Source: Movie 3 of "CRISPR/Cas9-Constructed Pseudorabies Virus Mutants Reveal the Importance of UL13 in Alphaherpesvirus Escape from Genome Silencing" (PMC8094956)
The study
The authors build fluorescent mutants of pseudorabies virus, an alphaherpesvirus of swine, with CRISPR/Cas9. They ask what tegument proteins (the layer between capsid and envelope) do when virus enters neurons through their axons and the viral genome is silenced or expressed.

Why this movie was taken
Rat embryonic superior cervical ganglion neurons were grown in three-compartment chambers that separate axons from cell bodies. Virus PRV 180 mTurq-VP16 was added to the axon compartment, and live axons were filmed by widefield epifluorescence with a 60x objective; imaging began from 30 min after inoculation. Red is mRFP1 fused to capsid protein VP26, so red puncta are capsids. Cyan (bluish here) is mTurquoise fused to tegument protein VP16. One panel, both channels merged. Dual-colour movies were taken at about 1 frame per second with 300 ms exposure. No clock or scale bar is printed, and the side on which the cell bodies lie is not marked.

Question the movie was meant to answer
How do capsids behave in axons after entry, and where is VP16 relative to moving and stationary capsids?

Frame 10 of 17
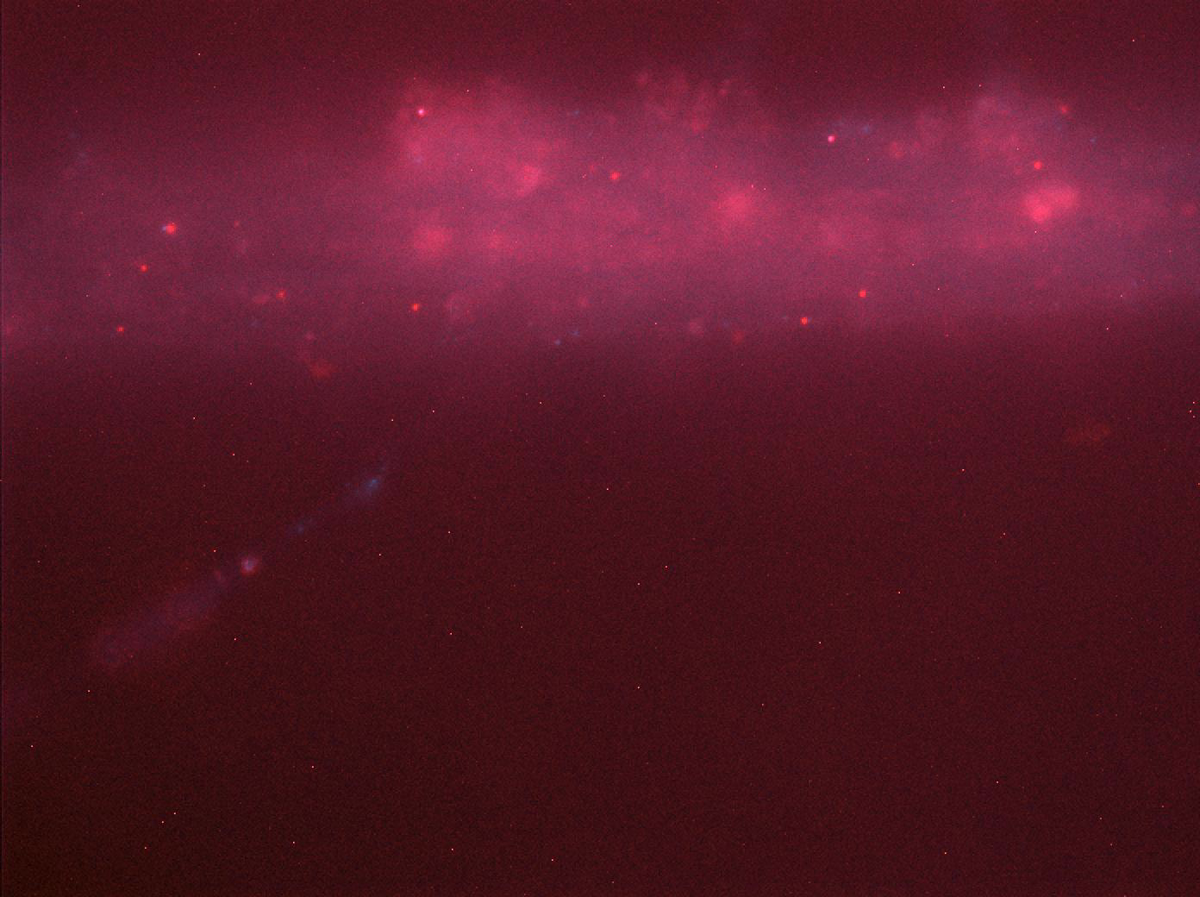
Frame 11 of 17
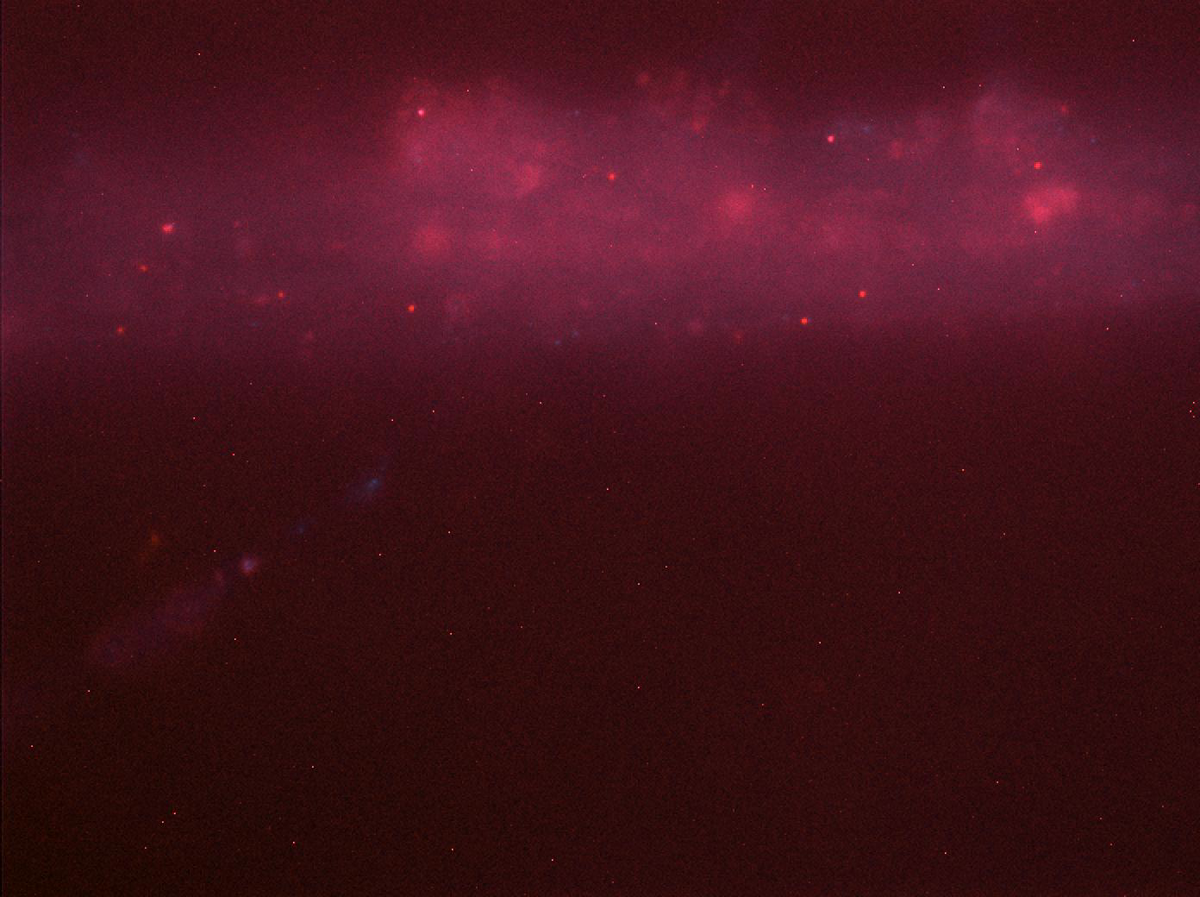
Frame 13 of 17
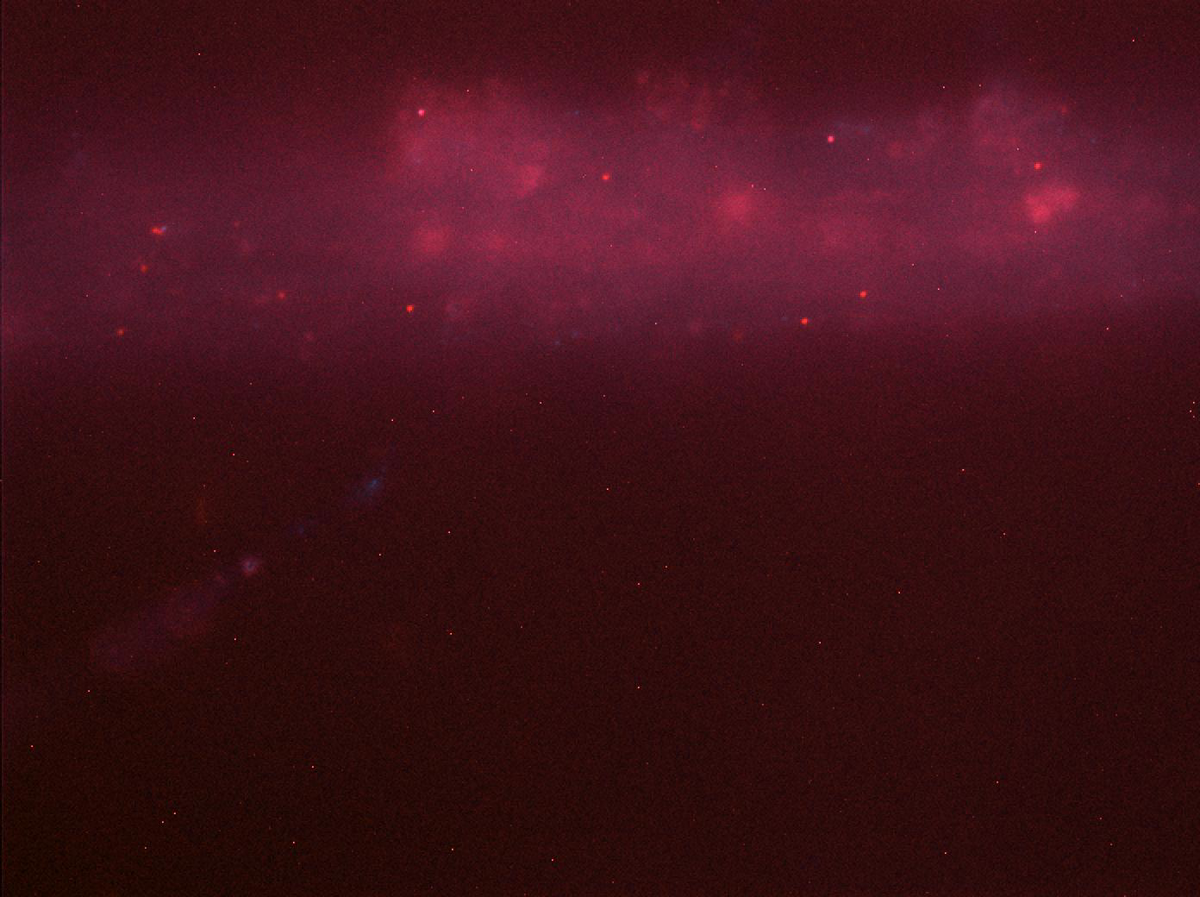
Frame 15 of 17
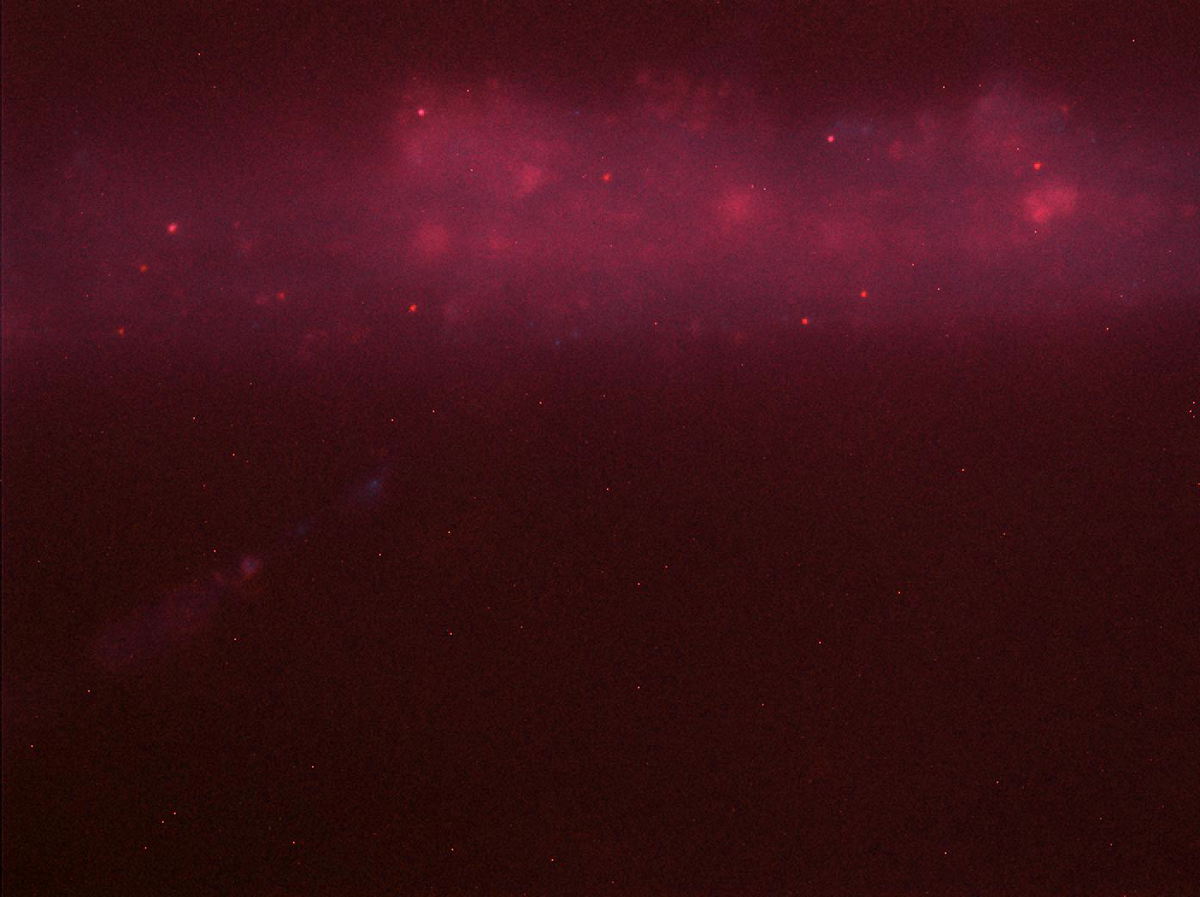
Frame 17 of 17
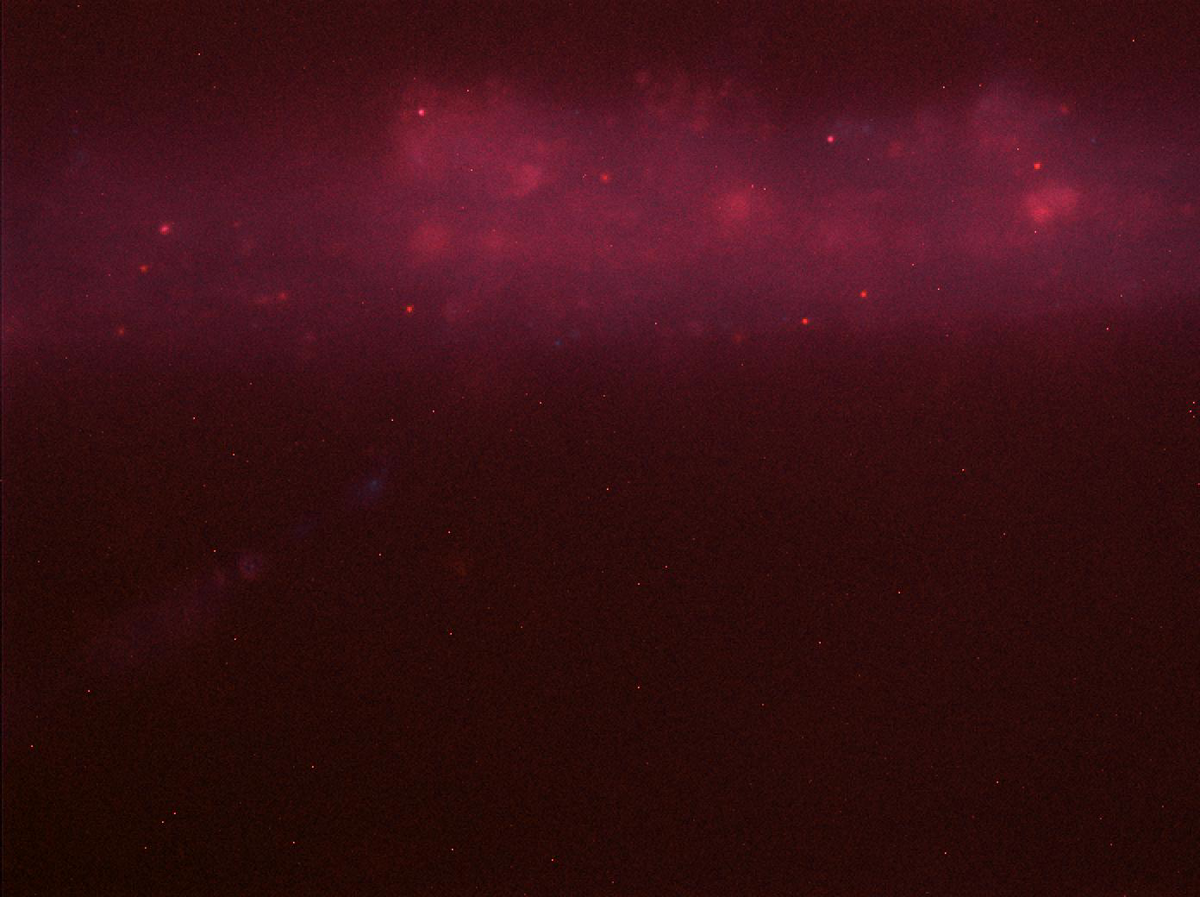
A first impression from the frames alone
Separate capsids make small movements in phase while close neighbours stay fixed. Seen: when the VP16-bearing particle jumps at frame 12 and again at frame 16, the halted runner and the mid-bundle capsid make smaller shifts in the same direction. As the particle returns in frames 13-15 and at frame 17, the runner drifts slightly back too, while the mid-bundle capsid mostly stays. The immobile lower-edge capsid, the upper-edge dual-labelled puncta and the steady capsid beside the swinging particle do not follow, so stage drift is unlikely. Inference: independent motors should not share timing across the bundle. Some axons may be sliding, swaying or contracting locally, or adjacent axons may be mechanically coupled. If so, part of the apparent motor-driven swing is axon movement. The shifts are small, some are near the localisation limit, and there are only two cycles, so chance agreement is possible.

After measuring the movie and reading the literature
Virus particles seem to jerk together, probably coincidence
At two moments in a seven-frame stretch, three separate virus capsids in one nerve-fibre bundle shift the same way while close neighbours stay still, but this is two events in one movie, is absent for one of the three capsids in earlier frames, and cannot be told apart with confidence from chance agreement of independent jitter.

Capsids in axons are thought to be hauled one by one by their own motors, so capsids that move in step would suggest that axons or tracks move. What would decide this cannot be tested here: nothing marks the axons, and no phase time series is given.

The shifts are real. The VP16-bearing particle jumps about 13 px, roughly a micrometre, at frames 12 and 16. At both (2 of 2) the halted runner and the mid-bundle capsid shift about 3-5 px the same way, far above the 0.05 px fit error. Correlations with the VP16 particle are 0.85 and 0.91; twelve other puncta reach at most 0.47. Neighbouring puncta stay fixed. My first texture test had one blob partly following; with bright puncta masked, no patch follows significantly. Drift and whole-bundle sway are excluded.

Details are weaker than the first note says. Over six steps the runner shares the sign in 5 and the mid capsid in 4, and an uninvolved capsid also in 4. At frame 17 the runner does not return; at frame 13 the mid capsid opposes.

Is it coupling? The runner shows none before frame 11 (r=-0.14), and without the two jumps its correlation is -0.18. Six steps are a loose test: a static clump reaches -0.81 by noise. With free choice of window and partners, chance matches the pattern in 4-6% of shuffles and 2.4% of random Movie 2 groups. In Movie 2, 0 of 105 pairs exceed 0.7; in Movie 1, 0 of 10. But injected coupling was recovered only 57.5% of the time, so these negatives are soft.

Some results go against chance. The fixed-window test gives p=0.03 or less. The VP16 particle and the mid capsid correlate at 0.75 over frames 6-17 (p=0.005, uncorrected), though only 0.25 over the whole movie. Two of ten automated pairs in this movie exceed 0.7, more than shuffling gives. One pair may be coupled, perhaps sharing an axon.

I favour coincidence for the three-capsid claim, with local track movement as a serious minority view for that one pair. The source paper's text, Fig. 5 and movie legends say nothing on shared motion in what I read. Cargo riding on moving cytoskeleton is known or proposed elsewhere, measured at far slower speeds. Faster, longer movies with an axon or microtubule marker would settle it.

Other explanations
1. Local mechanical coupling: sliding or stretching of axons or microtubule tracks (about 35%, mostly for the VP16-mid pair). For: zero lag, VP16-mid correlation in frames 6-17, parallel paths (slopes -0.166 and -0.169). Against: fixed puncta and static texture nearby, runner independent before frame 11, VP16-mid r only 0.25 over the whole movie.
1b. VP16 particle and mid capsid in one axon (within rival 1): joining line slope -0.117, near but not equal to the path slopes; the runner is off it. They lie 447 px (~33 um) apart. Not testable.
2. Stage drift, vibration or frame registration (<2%): common mode at most 0.36 px, masked texture does not follow.
3. Focus change or tracking error (<5%): spots stay compact and isolated; the brightness drop is at 10>11, not at the jumps; no repeated frames.
4. Sequential colour exposure: explains red-blue offsets up to ~8 px on the VP16 particle, but the co-shifts are all in red, so it does not create them.

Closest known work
PMC13015778 (opened, passages), conceptually nearest: hypothesis that organelles co-migrate with moving microtubules. Same: cargo carried by moving tracks. Differs: built on directed nuclear migration in developing neurons; no paired jumps of capsids.
PMC5544698 (opened, passages), nearest measured case: microtubules and docked mitochondria move in bulk along neurites, r-squared 83%. Differs: tens of um/h, steady, within one neurite, no virus.
PMC9635824 (opened, passages): retrograde flow of the microtubule array, slowing in axons. Differs in time scale.
PMC8906396 (opened, passages): PRV capsid tracking in trichambers; nothing on motion shared between capsids in the passages read.
PMC10999686, PMC7105375 (abstracts only): contractile forces in axon tracts and the axonal actomyosin skeleton.
Left as new, if real: brief simultaneous sub-micrometre shifts of separate capsids. I found none reported, but searched only openly licensed titles and abstracts.

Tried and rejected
Stage drift: rejected by steady puncta. Bundle sway: my first patch test was contaminated by the runner (blob at 390-470, 230-290 partly followed); repeated with puncta masked, no significant following. Lagged wave: best lag zero. Persistence: runner fails, mid capsid holds from frame 3 or 6 but not from frame 1. All-pair tests in three movies: no general synchrony; in the main movie 2 of 10 automated pairs exceeded 0.7 against 1.8% shuffled, which leans towards coupling. Runner positions before frame 7 were mislinked by the first tracker and partly interpolated; corrected from detected peaks and the window scan repeated. The zero from the single triple/window test in a check is not used: 15 smoother puncta only.

